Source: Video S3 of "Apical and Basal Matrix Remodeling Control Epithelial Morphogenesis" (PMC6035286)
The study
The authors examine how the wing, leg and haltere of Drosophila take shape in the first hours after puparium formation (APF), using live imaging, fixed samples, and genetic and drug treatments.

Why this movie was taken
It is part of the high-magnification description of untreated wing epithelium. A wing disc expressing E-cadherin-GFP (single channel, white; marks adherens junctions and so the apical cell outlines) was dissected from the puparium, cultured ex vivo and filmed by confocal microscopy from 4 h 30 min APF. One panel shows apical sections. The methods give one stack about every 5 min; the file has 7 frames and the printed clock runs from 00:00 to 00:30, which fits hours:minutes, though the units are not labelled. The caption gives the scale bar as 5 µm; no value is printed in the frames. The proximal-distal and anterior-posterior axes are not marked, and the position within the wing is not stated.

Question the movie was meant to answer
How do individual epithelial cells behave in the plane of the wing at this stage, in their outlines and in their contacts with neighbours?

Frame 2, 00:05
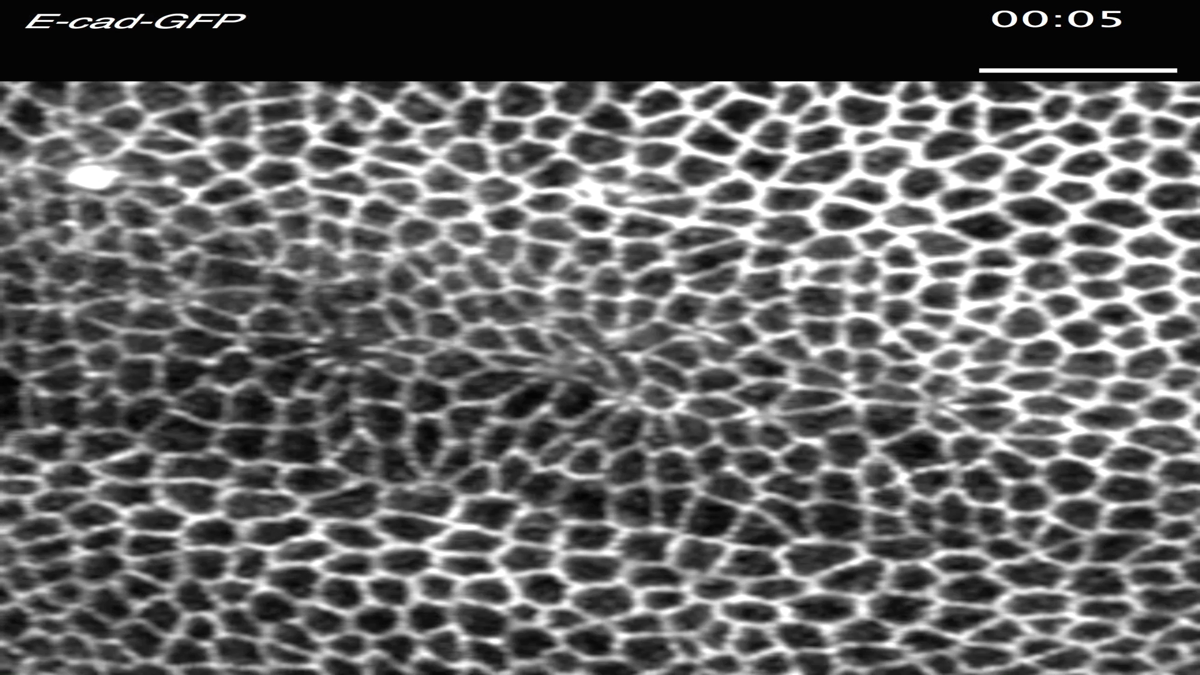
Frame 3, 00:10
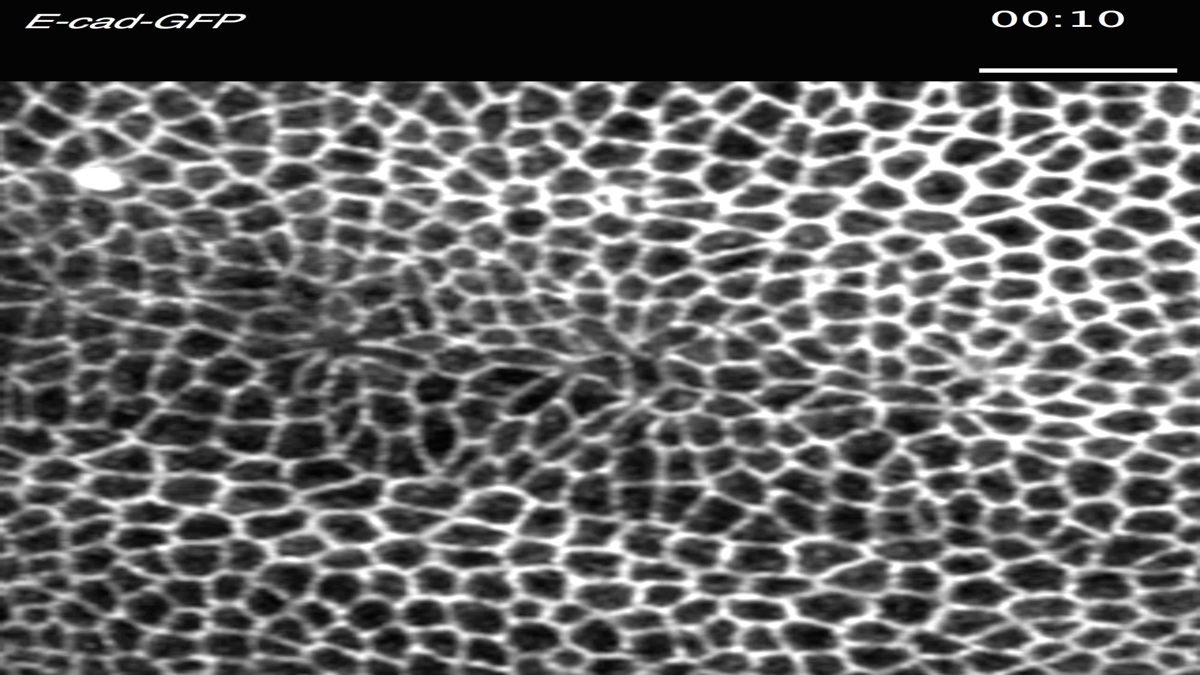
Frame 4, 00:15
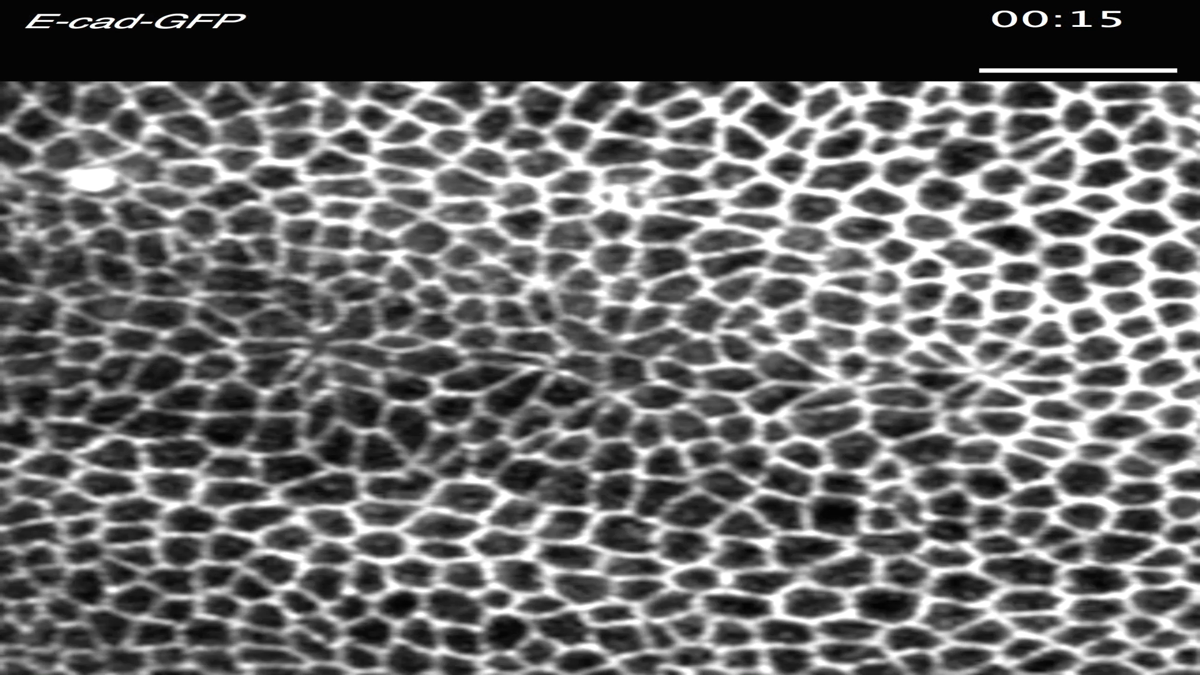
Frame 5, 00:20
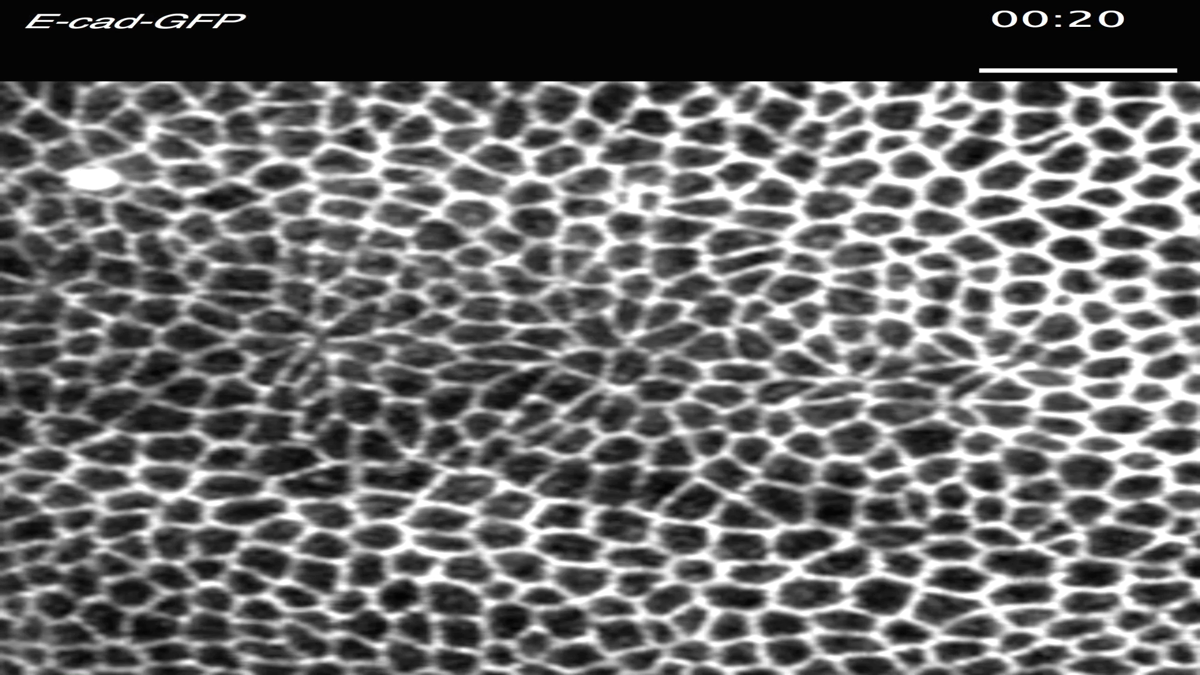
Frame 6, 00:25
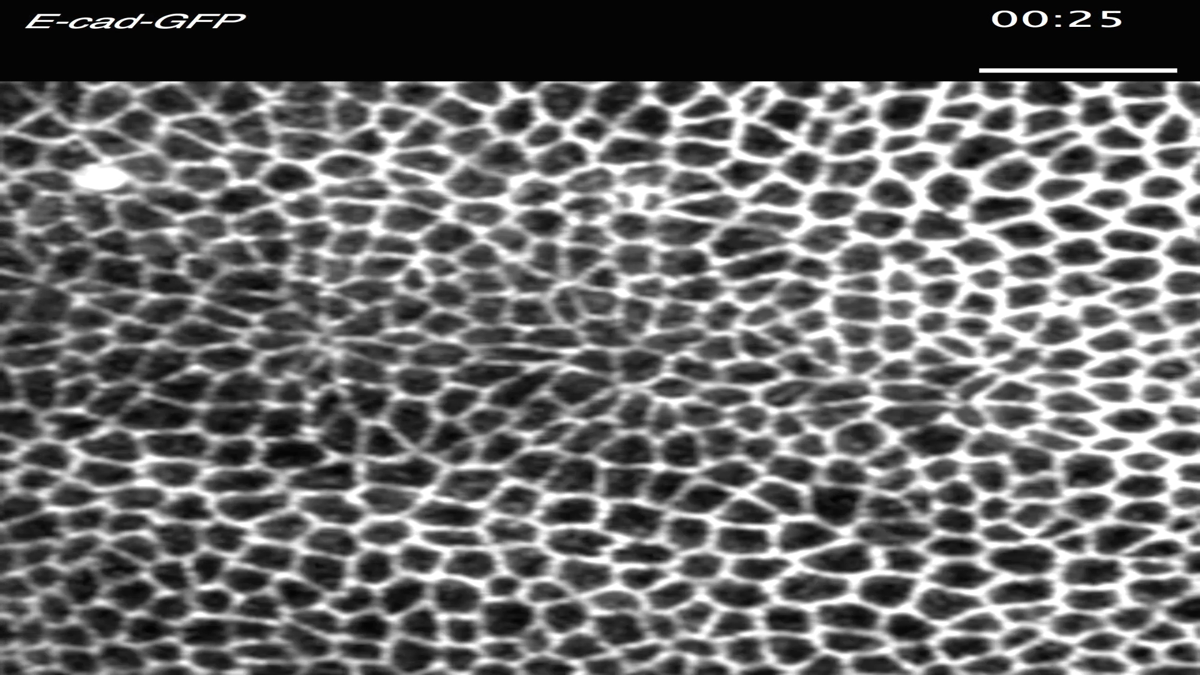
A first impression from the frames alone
Two neighbouring apices vanish together; the resulting rosette is resolved from one side by a single re-expanding cell. Two adjoining apices that were clear at 00:05 are pale at 00:10 and gone at 00:15, leaving about eight tapered cells around one bright vertex. One ring cell, squeezed to about 60% of its starting area, then widens into the vertex (00:20 to 00:30) and meets cells it had been separated from. Rosettes are usually described as forming by collapse of shared junctions; here the vertex forms by disappearance of apices. The paired timing suggests a shared cause, such as mechanical crowding, a sister pair or a local pit. The neighbour's squeeze and rebound suggest that tension is released after closure. Inference: apex loss could be a local route to neighbour change during wing elongation.

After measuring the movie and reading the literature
Two neighbouring cells leave wing surface, forming rosette
In one place in one film of an elongating fly wing, two touching cells lose their visible surface within about ten minutes and their neighbours close over the gap and make new contacts; the paper already reports and counts rosettes started by cell loss, although it does not single out pairs.

As the wing lengthens its cells change neighbours. The first reader saw two touching cells lose their apices, a rosette form, and one squeezed ring cell push back in.

What cannot be tested comes first. These are apical sections without depth, death, myosin or tension markers, so whether the cells left the epithelium, and why, is open. The clue said to show released tension was tested and came out against the claim: of 146 other flank cells tracked, 30 shrank as much as the ring cell C and 10 also recovered as much at one threshold, 58 and 25 at another; tracking and segmentation errors inflate these counts. C's dip is 50% or 65% of its earlier dark aperture depending on threshold, but its outline area falls only to 88%, and another ring cell, G, dips and recovers too. The ring closes on two linked vertices, not one.

What stands is one event in one movie. Apices A and B share a border at 00:00 and 00:05, shrink from about 1,100 px to 524 and 424 px by 00:10 while their interiors brighten to 137 and 158 (field median about 46), and have no separate outline at 00:15. Seven clear cells and one marginal cell ring them. C then gains contacts with E and G that were absent before and last to the end. A faint ridge in one frame leaves doubt whether C's grey tail is a remnant of B.

The best reading is two T2 events close in time, followed by a T2-initiated rosette; a pit hiding the cells is the main rival. Pairing may be coincidence: random placement gives an adjacent pair 10-24% of the time, two other apices in the flank vanish singly, and no paired loss was confirmed in the four other movies opened, only one of which was measured.

The source paper already holds the main point. Its text lists T2 extrusion and rosettes and cites this movie; Fig 3D draws a cell shrinking away to leave a rosette that resolves; Fig S2A says rosettes were often initiated after a T2 event and plots T2-initiated rosettes as the largest class, about 58% by eye. Only the pairing is not described in what I read, and it rests on one pair. Near-simultaneous loss of neighbours is known in the larval epidermis (PMC11472926). The finding is sound in outline and ordinary in meaning.

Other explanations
1. A local pit or fold takes the apices below the recorded plane while the cells stay: about 18%. For: the site ends a row of puckered convergences; the left one is a diffuse grey patch in f1-f3 that sharpens later; stacks were at 1-2 um steps. Against: A and B do not return by f7 and new contacts persist. Needs z planes; not testable here.
2. Only one apex leaves and the grey tail is B, or B and C are confused: about 10%. For: the f6 ridge and the pale single cell in f7. Against: one outline at f7 where three stood.
3. Junction collapse with no apex loss: under 2%; two outlines disappear.
4. Bleaching, drift or scaling: unlikely, since most interiors do not brighten.
Separate question, the pairing: coincidence is not excluded. With 4-6 pale cells among 311, random placement gives an adjacent pair with probability 0.10-0.24, and the pair was picked after looking.

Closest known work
Nearest: PMC6035286 (source; opened in passages, Fig 3, Fig S2): same tissue, stage and movie, apex loss starting rosettes is reported and counted. Left as new: only that 1 observed event involves two adjoining apices with two linked vertices.
PMC11472926 (opened in passages): near-simultaneous loss of neighbouring cells in Drosophila larval epidermis, linked to reduced ERK activity; apoptotic, other tissue, no rosette link in passages read.
PMC4574473 (opened in passages): counts T2 extrusions and their share of tissue shear in the pupal wing from 16 h APF; later stage.
PMC11637009 (opened in passages): very few extrusions at 0-4 h APF; earlier stage.
PMC6894751 (opened in passages): delamination in germband extension called known; different subject.
PMC9233712 (search abstract only): caspase-dependent extrusion in pupal notum.

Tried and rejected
'Squeezed neighbour rebounds as tension is released': rejected as evidence, since 10/146 (<130) or 25/146 (<160) unrelated cells do the same in my tracking, the size depends on threshold, and G does it too. 'One bright vertex': replaced by two linked vertices. 'Two lost apices imply a shared cause': not supported (two single losses).
Method limits: phase correlation gave shifts up to 24 px; the template match from f4 to f3 was weak (0.517), so event cells were followed by eye, with some watershed labels merged by hand. The automatic adjacent-pair search did not flag A-B at f3 and flagged another pair at f4, (606,196)-(633,199), beside a bright spot; that pair was not pursued, so the single-versus-paired tally is provisional. Searches covered only openly licensed papers by title and abstract words.

